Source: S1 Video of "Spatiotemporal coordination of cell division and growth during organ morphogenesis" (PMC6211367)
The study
The authors track growth and cell division by live confocal imaging in the first leaf of Arabidopsis thaliana seedlings, in wild type and in the speechless (spch) mutant, which lacks stomatal lineages, and build computational models of leaf growth.

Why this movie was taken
It is an example of a cell assigned to the stomatal lineage in a leaf with functional SPCH (treated as wild type), enlarged from a whole-leaf time-lapse of the abaxial epidermis in a perfused imaging chamber. One cell and whatever it gives rise to are cropped out on black. Both markers are GFP and appear together in greyscale: PIN3:PIN3-GFP marks cell membranes (outlines) in the epidermis; pSPCH:SPCH-GFP reports SPCH protein, scored in the nucleus. Single panel, 2D projections. Stated interval 1 h, duration 57 h, with 18-24 h missing because the stage moved; the file has only 42 frames and no clock, so exact frame times are uncertain. Scale bar 10 µm.

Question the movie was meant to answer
Does this cell divide, and if so when and how, and where and when is SPCH signal seen in it and in any daughter cells?

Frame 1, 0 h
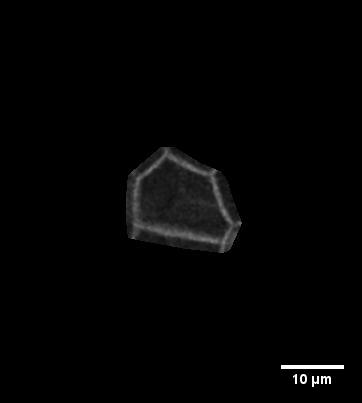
This is a single abaxial epidermal cell in a young Arabidopsis leaf, where cells joined by shared walls must grow together while some keep dividing. SPCH, a bHLH transcription factor, starts the stomatal lineage. In other work on this epidermis, SPCH-expressing cells typically divide asymmetrically; the smaller daughter tends to keep SPCH and meristemoid character, while the larger may lose it and expand as a pavement cell or divide again. Cortical polarity proteins such as BASL help set that asymmetry, and MAPK signalling promotes SPCH degradation, so the protein level reflects turnover as well as transcription. The movie asks whether this cell divides, how equally, and which descendants carry SPCH.

At the start the cell is undivided: PIN3-GFP traces a closed, roughly six-sided outline about 15 µm across and about 150 µm² in projected area, with no membrane crossing the interior. Its sides are nearly straight, without the lobes of a maturing pavement cell, which fits a young, still proliferative epidermis. No distinct nuclear SPCH signal stands out; the interior holds only a weak, diffuse haze. Because both reporters are GFP, that haze cannot be assigned to SPCH. The cell's stomatal assignment therefore probably rests on its later behaviour, and SPCH is either absent now or below detection.

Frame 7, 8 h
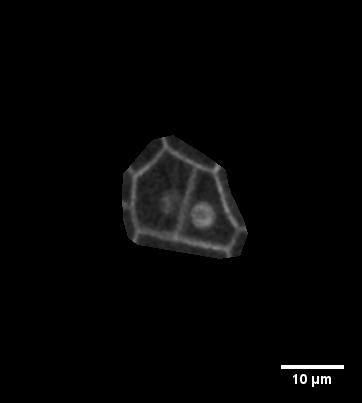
SPCH accumulated in this cell just before or as it divided, and within about an hour of cytokinesis it became unequal between the daughters. The signal is undetectable through 3 h, then at 4 h fills a broad, diffuse body about 5 µm across, off centre: either the premitotic nucleus or SPCH dispersed early in mitosis. By 6 h two compact, similarly bright daughter nuclei lie about 8 µm apart with no visible partition, so mitosis fell between these two successive frames. At 7 h PIN3-GFP marks a faint new membrane and both nuclei have moved back toward it; the larger daughter's is already the dimmer.

By 8 h the partition is distinct and only mildly asymmetric, giving daughters of roughly 100 and 80 µm². The smaller keeps a bright nucleus, its dimmer centre probably the nucleolus; the larger's has faded further. Similar signal at 6 h argues against unequal inheritance and suggests faster SPCH loss in the larger daughter, perhaps through MAPK-promoted degradation (PMC7046557), although nuclear movement in depth could contribute. In a non-stomatal division filmed on the same leaf, weaker SPCH fades from both daughters within a few hours, so retention by one daughter, rather than loss by the other, is what marks this lineage. The combined outline grew about 25% in these seven frames, about 6 h at the stated hourly interval, so growth continued through division.

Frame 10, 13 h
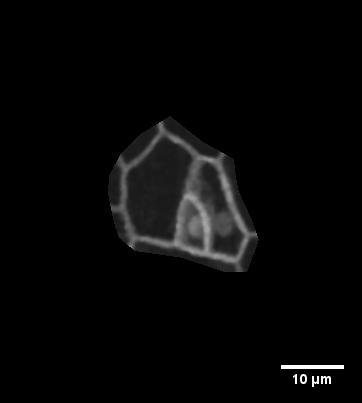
The SPCH-retaining daughter has divided again, this time strongly asymmetrically, as expected of a stomatal-lineage cell. By 13 h a curved PIN3-GFP membrane runs from the first partition to an outer wall, cutting off a corner cell of about 30 µm² from a sister nearly three times larger. Neither mitosis nor a forming plate was caught, because the division almost certainly fell in the recording gap between 11 and 13 h: combined area jumps about 36% in that single step, against about 3–4% per hour before it, and another cell filmed on the same leaf jumps by a similar amount at the same moment. At that earlier rate the jump needs about 8 h, matching the stated missing period, so the timing of this division is known only to within those hours.

SPCH persists through 10 h and weakens and blurs at 11 h, perhaps premitotically, though the tilted-looking partition makes focus an alternative. After division both sister nuclei carry it, somewhat brighter in the small cell, the probable meristemoid. In other work SPCH lasts only briefly in both daughters before the larger loses it (PMC8009662), so the division probably came late in the gap. Polarity proteins such as BASL, unseen here, probably positioned the wall. The SPCH-negative first daughter remains undivided and reaches about 145 µm².

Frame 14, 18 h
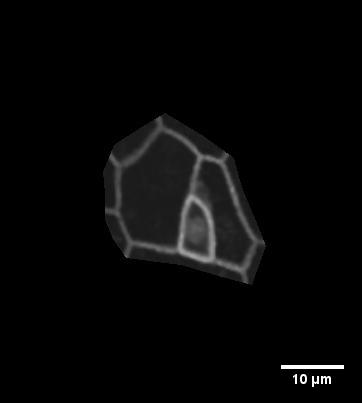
The two sisters of the asymmetric division have now taken different states: the meristemoid keeps SPCH while its larger sister loses it. Both nuclei carry SPCH at 13 h, but the larger sister's weakens at 14 to 15 h, is faint at 17 h and sinks to the background by 18 h, a fall spread over only about 4 hourly frames. The progressive decline suggests that the sister stopped replenishing SPCH and degraded what remained. In other work, BASL-scaffolded MAPK signalling does this in the larger daughter (PMC7046557); neither is imaged here. The meristemoid's signal also dims and spreads, so its SPCH may be falling too, although focus could contribute.

A second, hazy wedge lies in the sister against the meristemoid's tip. It is separate from the sister's nucleus, which sits beside the meristemoid's flank through 17 h, so the wedge is not that nucleus; a sloping or deeper division wall is likelier.

PIN3-GFP becomes relatively strong around the meristemoid, perhaps reflecting higher PIN3 in this small cell, although membrane depth also affects brightness. No cell divides. All three enlarge by roughly 15 to 25%, so SPCH loss does not yet bring an obvious growth difference.

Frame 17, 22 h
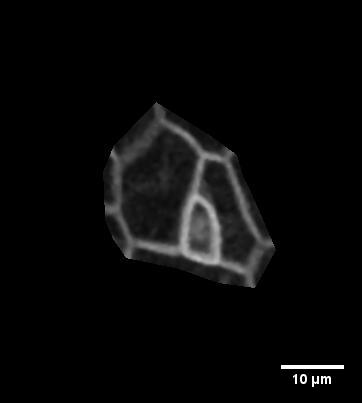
The meristemoid is holding SPCH between divisions. Its nuclear signal looks compact and somewhat brighter at 19 h and remains visible at 22 h, so its SPCH is not falling steadily, and the dimming seen by 18 h probably came partly from focus. Since SPCH turns over quickly in other work, the meristemoid is probably still making it or shielding it from degradation. The softer signal at 22 h accompanies blurred membranes throughout, so it is not good evidence of SPCH loss or of mitosis.

In the larger sister, the place where the nucleus lay beside the meristemoid's flank shows at most a barely detectable patch, so its SPCH stays near or below detection. The hazy wedge against the meristemoid's tip persists at a steady strength through 21 h and narrows at 22 h. It lies apart from that nuclear position, so it probably marks a sloping or deeper part of the division wall and says little about SPCH.

No cell divides. Total area rises by about a tenth, and the SPCH-negative first daughter reaches about 200 µm² without lobes, so it is expanding but not yet visibly shaped as a mature pavement cell.

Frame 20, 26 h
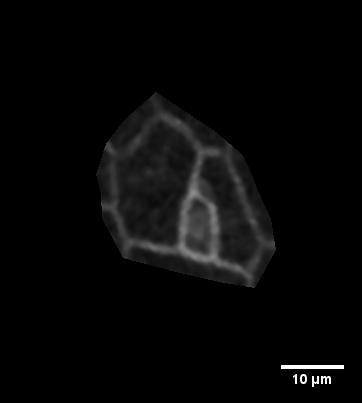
The meristemoid is still between divisions and keeps SPCH in its nucleus. The signal stays in the same part of the cell from 22 to 26 h, with no new membrane across it. At 26 h it is still distinct although PIN3-GFP outlines have dimmed in all three cells, so that shared dimming, probably from focus or depth, says nothing about SPCH or PIN3 levels.

The larger sister shows no clear nucleus beside the meristemoid's flank, where it last carried SPCH. The hazy wedge against the meristemoid's tip persists and looks rounder at 26 h, as the outlines soften. Because the wedge and the nucleus were separate after the second division, this change is more likely a sloping wall seen at a different depth than SPCH returning, although a nucleus that has moved there cannot be excluded.

The SPCH-negative first daughter is undivided and unlobed. Growth is slight until 26 h, when most of the apparent enlargement arrives at once. Another cell on the same leaf enlarges by a similar step at that moment, so a shift in depth or tilt of the leaf is likelier than a growth burst in this clone.

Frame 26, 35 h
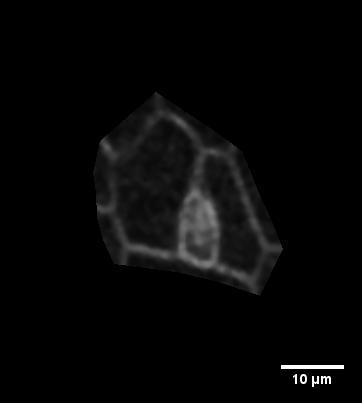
The meristemoid has divided its nucleus again, with SPCH rising beforehand and entering both daughter nuclei. SPCH strengthens from 28 h and by 29 to 31 h fills a broad body across the cell's middle, probably an enlarged premitotic nucleus. At 32 h two similarly bright bodies sit at opposite ends of the cell, about 6 µm apart, so mitosis fell within about an hour, along its long axis. By 33 h both have moved back toward the middle, repeating the sequence of the first division.

That return suggests a new transverse wall between them, but PIN3-GFP does not clearly resolve one by 35 h, so daughter sizes remain unknown. By then the signal is dimmer and mottled; turnover or focus could explain this, and no SPCH difference between daughters is established. Strong SPCH fits an amplifying division, since SPCH is low in cells forming guard cells in other work (PMC13286351), but SPCH level in newly born cotyledon meristemoids did not predict whether they would divide again or commit (PMC10881030), so the signal alone does not decide the type.

The larger sister shows no distinct nuclear SPCH and does not divide. The first daughter stays SPCH-negative and undivided.

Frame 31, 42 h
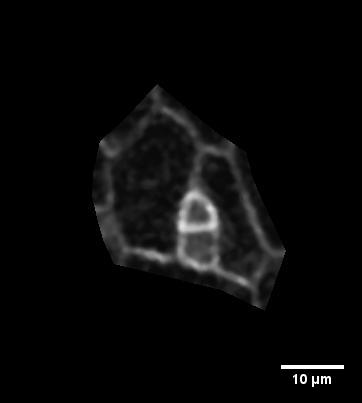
The meristemoid has completed cytokinesis with a transverse wall, and its unequal daughters fit an amplifying-type division rather than the symmetric one that makes guard cells. PIN3-GFP first resolves the partition at 36 h, and by 42 h it is straight and strong, separating a tip daughter of about 20 µm² from a basal daughter of about 30 µm²: more unequal than the first division, far less than the second. The tip cell is now enclosed entirely by its own clonal relatives. In other work, such inward divisions help keep stomata apart.

PIN3-GFP rises progressively around the tip cell from 38 h, from about 2.1 to 2.7 times the strength of the larger sister's outer wall, while the basal cell's outline does not, so focus alone is an unlikely cause. The meristemoid showed similar enrichment after its own birth, so the tip cell is probably the new meristemoid.

SPCH does not settle this. The tip cell's interior is brighter at 36–38 h, but by 40–42 h both daughters have a similar, weaker haze with no distinct nucleus. SPCH is probably declining in both, although nearby membrane contributes to signal in such small cells.

The two larger cells remain undivided, without clear nuclear SPCH.

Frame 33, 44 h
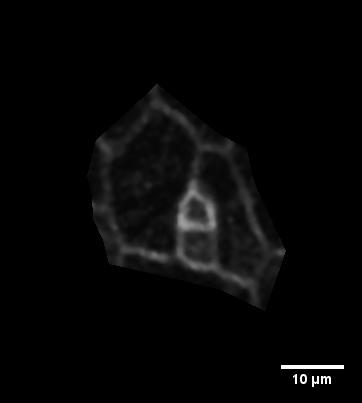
The clone is in a pause after its third division: no cell divides, and both daughters of the meristemoid remain without a distinct SPCH-bearing nucleus. Their weak interior haze dims by 44 h, but PIN3-GFP dims in every cell too, so this loss is probably mostly focus or signal collection and is not new evidence of SPCH turnover. The basal cell's centre is a little brighter and mottled against darker edges, too unclear to call a nucleus. Still, neither daughter has shown a clear nucleus since 40 h, whereas the meristemoid visibly held SPCH for hours after its own birth, so SPCH may be low here.

The tip cell is also small enough to be near the end of dividing. In cotyledons, meristemoids born below about 32 µm² tend to commit to stomatal fate rather than divide asymmetrically again, and SPCH level at birth does not predict which they do (PMC10881030). At about 20 µm² the tip cell falls under that size, although the threshold in this leaf may differ and no commitment marker is imaged.

PIN3-GFP stays strongest around the tip cell despite the dimming, so its relative enrichment persists. The SPCH-negative first daughter widens slightly, still without lobes.

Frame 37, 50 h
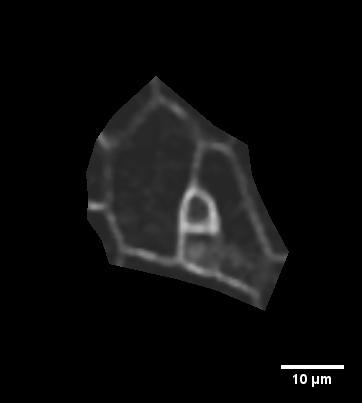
The basal daughter of the third division now probably shows weak nuclear SPCH, while the tip cell does not. From 46 h a faint rounded body about 3 µm across lies in the basal cell, and by 50 h it is brighter than the tip cell's darker interior. If it is a nucleus, the tip cell's strong PIN3-GFP is not a reliable guide to SPCH or meristemoid identity. That tip cell could be losing SPCH on its way to guard mother cell fate, but no fate marker is imaged.

PIN3-GFP fades at 49–50 h along the wall between the basal cell and the larger sister, and at 49 h also at the adjoining end of the third-division wall, while haze spreads across the basal cell and sister. The cells have probably not merged; a tilted or deepened wall is likelier, with local PIN3 loss possible. This also makes the basal signal less certain.

No cell divides and growth is slight.

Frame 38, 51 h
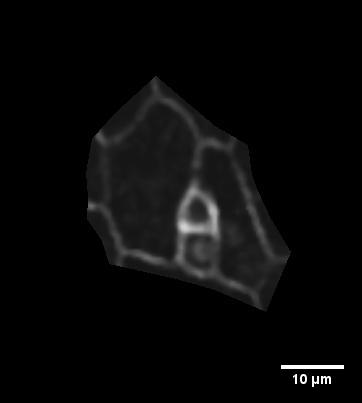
The basal daughter is still a separate cell and probably holds a low level of nuclear SPCH, while the tip cell shows none. PIN3-GFP again traces the wall between the basal cell and its larger sister, though weakly, so the gap at 49–50 h was probably a tilted or deeper wall rather than lasting PIN3 loss or fusion.

With the haze reduced, a rounded body about 3 µm across stands near the middle of the basal cell, ringed by darker cytoplasm or vacuole. This strengthens its reading as a nucleus. It looks more central than at 50 h, but nuclear movement and a changed focal depth cannot be separated. The signal is far weaker than before the third division, so it gives no clear sign of imminent mitosis.

The tip cell keeps the strongest PIN3-GFP around a dark interior, so the two markers remain uncoupled. The larger sister shows a faint, soft patch beside the third-division wall, near where its nucleus carried SPCH after the second division. It may be that nucleus with trace SPCH, but it is too weak to be sure. No cell divides.

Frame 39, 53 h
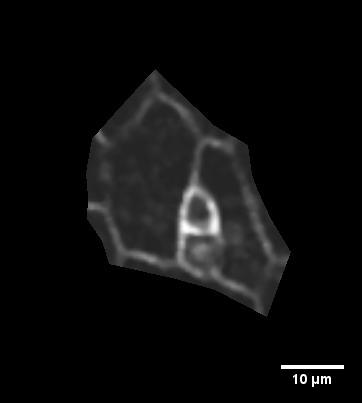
The basal daughter still carries its weak nuclear signal, so low SPCH there now looks sustained rather than a one-frame effect. The body keeps its place near the middle of the cell and stands out somewhat more at 53 h, even relative to the walls, but the interiors of all the cells are also hazier, so a real rise in SPCH is possible but not shown. It has neither enlarged nor split, and no new membrane crosses the cell, so nothing yet points to mitosis.

The tip cell remains without a detectable SPCH nucleus. PIN3-GFP around it is brighter, but the walls and interiors of the other cells brighten in step, so its strength relative to the larger sister's outer wall stays about 3.5-fold and no new PIN3 build-up is shown.

The wall between the basal cell and the larger sister fades again, as at 49–50 h. Its return at 51 h makes a tilted or deep wall the likeliest cause. The larger sister's faint patch reappears in the same place, perhaps a nucleus with trace SPCH. Growth is slight.

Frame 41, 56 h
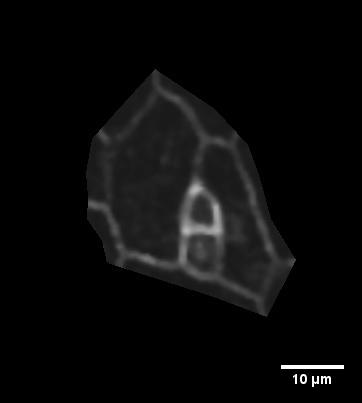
The basal daughter ends this interval undivided, with its weak nuclear SPCH rising only briefly. Its body is compact and brightest at 54 h, then a dim smudge at 56 h. The larger sister's patch does the same, becoming rounded and about 3 µm across at 54 h before nearly fading. That shape strengthens its reading as a nucleus with trace SPCH, although autofluorescence is not excluded. Because both signals fade together as PIN3-GFP around the tip cell dims, changed depth or signal collection is as likely as SPCH turnover, and no premitotic rise like that at 29 to 31 h is established.

PIN3-GFP again traces the wall between these two cells from 54 h, further supporting a tilted or deep wall. The tip cell keeps the strongest outline and no detectable SPCH nucleus.

The clone remains four cells from three divisions, with no guard-cell-forming division seen. The SPCH-negative first daughter is still large, undivided and unlobed.

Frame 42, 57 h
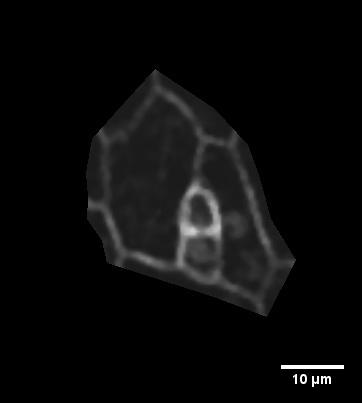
The larger sister still has a nucleus with probable weak SPCH: its signal returns beside the tip cell as a rounded body about 3.5 µm across, with a dimmer off-centre patch that could be the nucleolus, as in the 8 h nucleus. Its return in the same place within an hour makes changed depth the likelier cause of the fading at 56 h, with SPCH turnover less likely. Autofluorescence remains possible.

The basal daughter's nuclear signal becomes broader, about 3–4 µm, but stays dim and soft-edged. Premitotic enlargement is therefore not established, and the tip cell still shows no distinct SPCH nucleus. PIN3-GFP thins at the middle of the wall between these two, probably because the wall tilts or lies deeper, since cytokinesis finished long before.

No cell divides. The movie ends with three divisions and four cells: SPCH rose before the first and third, then persisted unequally among descendants. The first daughter remains SPCH-negative, and no stoma has formed.

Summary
SPCH drives stomatal-lineage divisions, and in this clone three rounds made four cells. Frame labels are nominal: frames are about an hour apart, with about 8 h between the 11 and 13 h labels, so the file spans about 48 h. The undivided cell had no detectable SPCH until 4 h, went through mitosis between 4 and 6 h (3–4 h of real time), and was split by a mildly unequal wall by 8 h. The larger daughter lost SPCH and never divided again. The smaller kept it and divided strongly asymmetrically during the recording gap, producing a meristemoid of about 30 µm² and a sister nearly three times larger. The sister's SPCH faded within about 4 h while the meristemoid's persisted, then rose from 28 h. Meristemoid mitosis followed at 31–32 h (29–30 h of real time), with a transverse wall resolved at 36 h. Later SPCH was weak: probable in the basal daughter and larger sister, undetected in the tip cell's nucleus. Total area rose nearly fourfold, to roughly 540 µm². Unequal SPCH maintenance thus probably confined further division to progressively smaller cells; BASL and MAPK activity were not imaged. No stoma formed.

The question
Yes, the cell divides, and so do some of its descendants. The movie answers this clearly for the number, order and geometry of divisions: mildly unequal (6–8 h), strongly asymmetric (complete at 13 h), then moderately unequal, about 1.5 to 1, within the meristemoid (32–36 h). The first and third mitoses are timed to about an hour; the second only to the roughly 8 h gap. SPCH location is answered clearly early on: before the first division (4 h), in both daughters (6–7 h), mainly the smaller (8 h), both products of the second division (13 h), then mainly the meristemoid (18 h), and both nuclei after its mitosis (32 h). After a non-stomatal division filmed on the same leaf, weaker SPCH disappeared from both daughters within a few hours, so lasting retention in one daughter is the lineage's signature. Location is only partly answered after 40 h, because both reporters are GFP and signals are weak.

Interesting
PIN3-GFP becomes strongest around the meristemoid by 18 h, then around its tip daughter from 38 h, reaching about three times the larger sister's outer wall, even without a detectable SPCH nucleus there. At about 20 µm² after its birth, the tip cell is below the roughly 32 µm² at which cotyledon meristemoids tend to commit to stomatal fate (PMC10881030). PIN3 could mark newly formed small cells, a cell nearing commitment or altered auxin export. Enrichment is fairly certain, its meaning is not; each wall also carries the neighbour's membrane. Test with a neutral membrane marker, separate-colour PIN3 and SPCH, a MUTE reporter and an auxin sensor.

Daughter nuclei stand about 8 and 6 µm apart after the first and third mitoses (6 and 32 h), then return toward the new wall within an hour. This may reflect cytoskeleton-driven positioning. The movement is likely, the mechanism a guess; test with nuclear and microtubule or actin markers and inhibitors, in 3D.

From the 18 to 57 h labels, about 28 h of real time, the first daughter, larger sister and meristemoid compartment each enlarge roughly 1.6–1.9-fold, despite different SPCH and division histories. Growth may be set by the tissue more than by cell identity. Confidence is moderate for one clone; test by 3D segmentation of many clones, including spch.

